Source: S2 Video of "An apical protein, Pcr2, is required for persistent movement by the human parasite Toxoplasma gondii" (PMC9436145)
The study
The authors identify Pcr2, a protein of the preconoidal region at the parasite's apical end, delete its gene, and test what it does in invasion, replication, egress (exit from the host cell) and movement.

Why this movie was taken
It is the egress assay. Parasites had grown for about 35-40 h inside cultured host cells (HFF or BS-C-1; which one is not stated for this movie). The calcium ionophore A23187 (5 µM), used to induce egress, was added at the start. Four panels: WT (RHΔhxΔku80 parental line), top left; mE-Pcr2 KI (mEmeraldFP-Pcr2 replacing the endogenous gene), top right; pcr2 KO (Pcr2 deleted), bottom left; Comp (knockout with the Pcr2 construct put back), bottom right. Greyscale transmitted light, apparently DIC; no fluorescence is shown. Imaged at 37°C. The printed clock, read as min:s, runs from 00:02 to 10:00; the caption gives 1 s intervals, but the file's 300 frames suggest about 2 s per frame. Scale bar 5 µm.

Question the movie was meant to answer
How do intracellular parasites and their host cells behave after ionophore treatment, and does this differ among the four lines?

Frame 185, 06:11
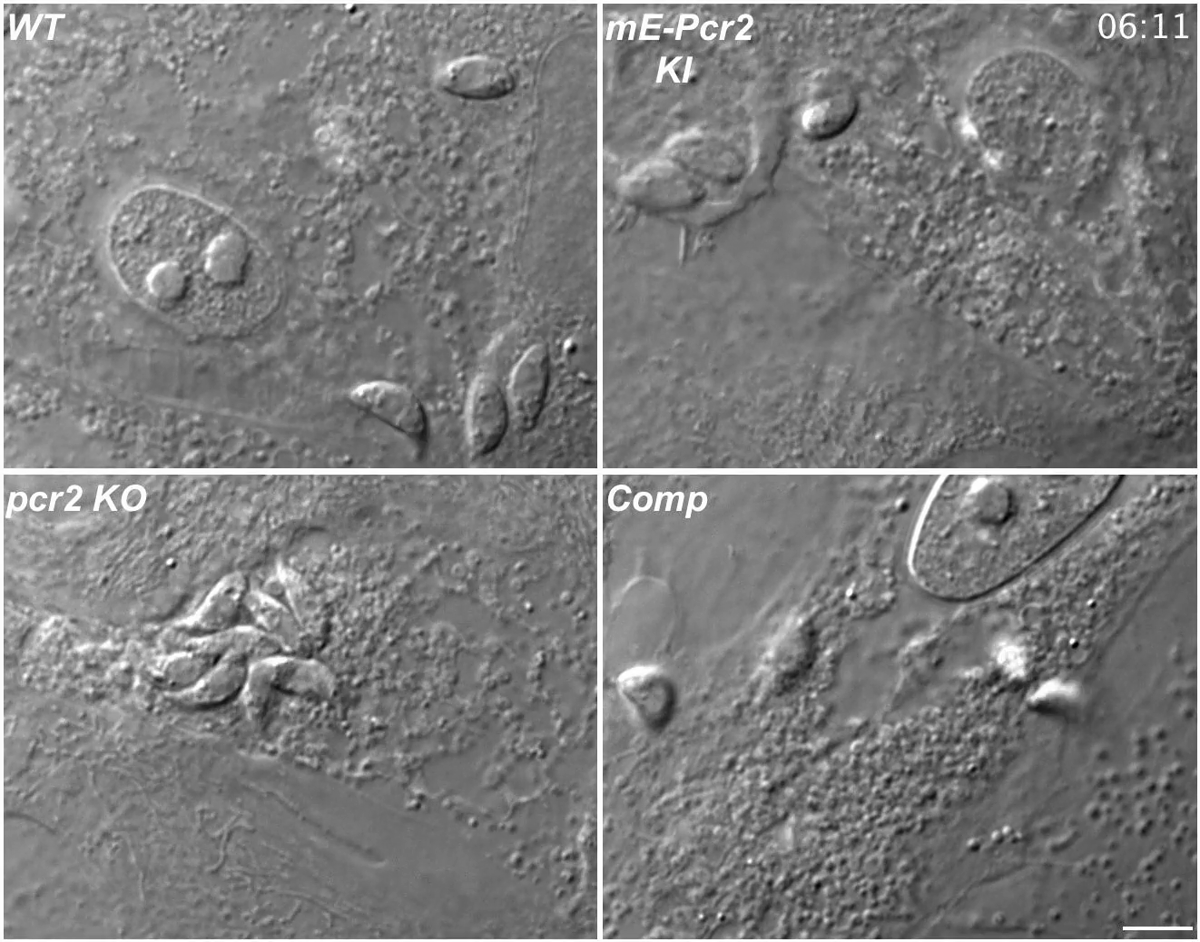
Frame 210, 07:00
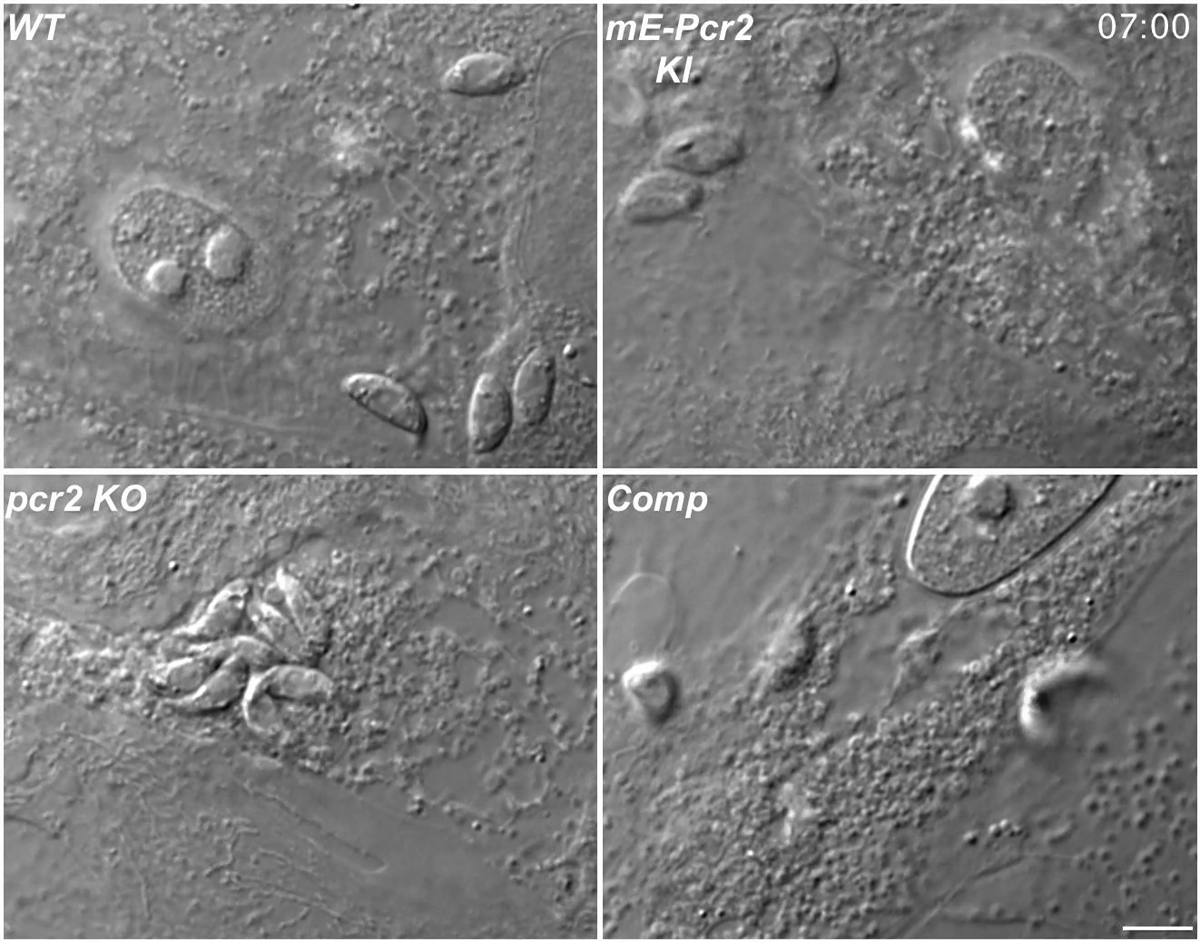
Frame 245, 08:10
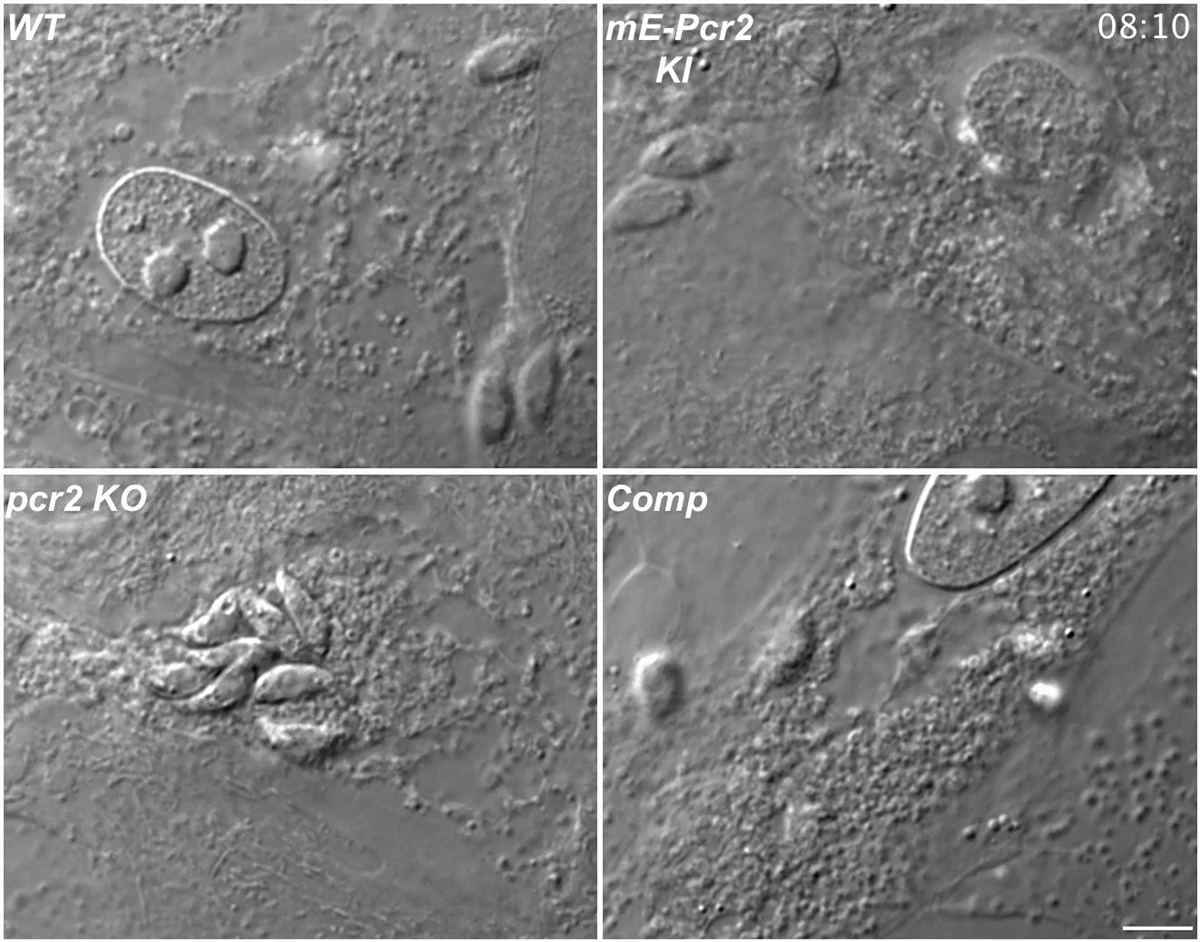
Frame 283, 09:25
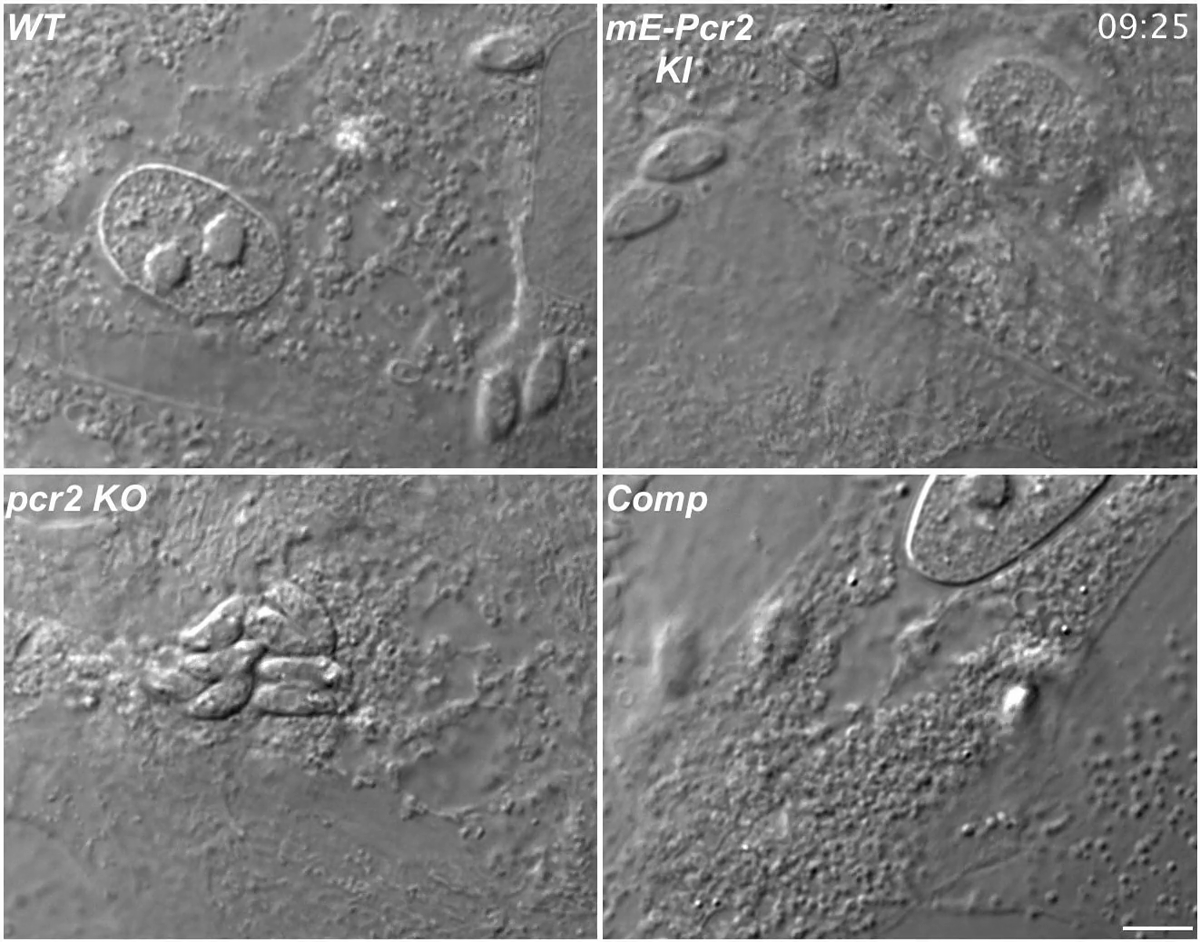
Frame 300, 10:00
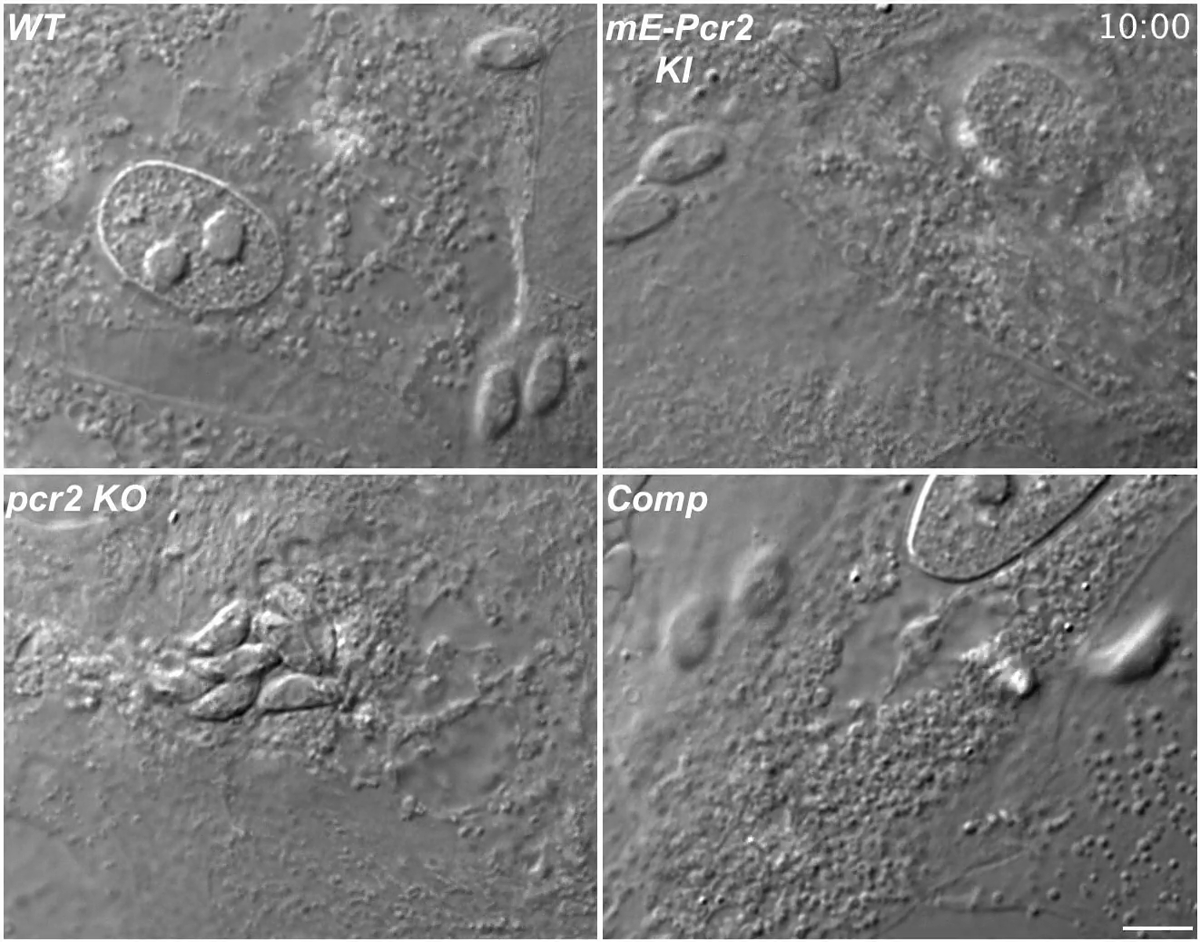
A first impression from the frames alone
A long thread forms late and ends on the exited WT pair, pointing toward a separated sister. Seen: a wavy line appears above the pair by about 06:52-07:26. By 07:59 it is a straighter strand with a broad base on the pair, and by 10:00 it is a thin, taut line running most of the way (roughly 15 µm or more) toward the upper parasite. The notes do not describe it. Inference: it could be a host margin retracting and snagged on attached parasites, a retraction fibre, or a residual membrane or actin connection between sisters. If the parasites hold the collapsing host margin, they are still adherent although they look inactive.

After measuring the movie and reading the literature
Late 'thread' is most likely a cell edge
In the one case filmed, a thread that appears late beside two escaped parasites is most likely a thickening, slowly moving host-cell border next to the burst cell, and probably not a tether joining sister parasites, although without labels this is not proven.

What cannot be settled comes first: this is one strand beside one pair of parasites, in one unlabelled focal plane. Who owns the line, and whether anything pulls on it, was not tested.

After ionophore treatment the WT parasites burst out and two settle near the right-hand border of their host. Fig 5C arrows both as having invaded a new cell. A cell border beside a smooth rounded body, which I take to be the neighbour's nucleus, is visible from the first frames. An oblique band lies on the pair by frames 120-138, well before frame 206. The border then thickens: contrast rises from about 33 to 62 grey levels. Refocusing exaggerates this, and contrast did not grow in the short stretch between the two late refocuses, but it rose steadily in the longer stretches before and after. The bright part is about 10-12 µm long; above it only a faint edge follows the nucleus. The upper parasite slid there late, so the thread's pointing at a sister is no evidence of a link.

From frame 200 to 300 the line moved net about 1 µm right and the pair 9 and 12 px, while the nucleus did not move sideways by more than 0.3 px within focus stretches. Lysed-cell debris moved upward instead. The line's DIC profile was one-sided in 36 of 36 measured profiles, unlike the parasites. This fits a margin, but a control on thin fibres in the KI panel gave mixed profiles, so it does not exclude a fibre.

In S4, one lysed akmt KO host draws in its margin to a similar bright straight edge while its parasites stay clustered. No separated sisters are needed for such a line, though there the edge belongs to the lysed cell.

I therefore put a host margin or fold at about 80%: the neighbour's about 55%, the lysed cell's about 25%. A sister-to-sister link is about 8%. The first reader's host-margin idea is supported in kind; that the parasites hold it is untested, since being carried by it would look the same.

The strand was not found in 0 of 3 other movies' sampled frames as anything comparable on a pair, nor in the pcr2 KO or Comp panels. The paper already reports contraction of lysed hosts, citing this movie. The KI panel shows a curved sheet growing around its re-invaded pair and gone by about frame 205; host ruffles wrapping parasites are known for myosin A mutants. This is an ordinary consequence of lysis beside a neighbouring cell, with little left as new.

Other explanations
1. Lysed host's margin snagged on the parasites (first reader's main idea), about 25%, inside the 80%. For: paper reports host contraction; the akmt cell. Against: its granules do not move right with the line; bright-left sign puts the rising side toward the neighbour's nucleus, a weak argument.
2. Membrane, residual-body or parasite F-actin link between sisters, about 8%. For: such networks exist in vacuoles (PMC5375643, abstract only); a fibre cannot be ruled out by profile since fibre controls overlap. Against: no strand seen trailing as the sisters separate in sampled frames 28-60; the upper part follows the nuclear edge.
3. Refocus on an ordinary, unchanging border, about 6%. For: refocus steps raise contrast and shift position. Against: contrast grows within two of three constant-focus stretches.
4. Active host ruffle as sole cause, about 6%. For: KI sheet grows around 1 re-invaded pair (frames 105-170) and is gone by about frame 205. Against: WT line persists and straightens.

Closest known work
PMC9436145 (source, opened): same movie; host contraction and reinvasion reported; line not described.
PMC5101828 (opened in passages): host membrane ruffles wrap MyoA-deficient Toxoplasma, including two joined sisters, then withdraw. Same: host membrane moving over a pair, nearest to the KI sheet. Different: motor mutant during entry; here motor-competent lines after ionophore egress, already scored as invaded.
PMC5375643 (abstract only): F-actin network joining parasites inside the vacuole; a different stage.
PMC3164638 (found, not opened).
Left as new: only that one such border was seen thickening over one re-invaded WT pair; a detail of reported host contraction.

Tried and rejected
Duplicate frames: none. Global drift: rejected; objects move differently. Ridge brightness as proof of a thread: rejected; debris scores as high. Start at frame 206: rejected. One-sided DIC profile as proof of a step: downgraded after fibre controls gave mixed ratios. Template tracks of the nuclear edge were poor (minimum NCC 0.48-0.64) and were replaced by registration within focus stretches. Akmt edge readout valid only at y 200 and 230; at y 170, 260 and 290 the peak was debris or the window border. S8 crops are too small for a strong negative. S3 was viewed, not measured.

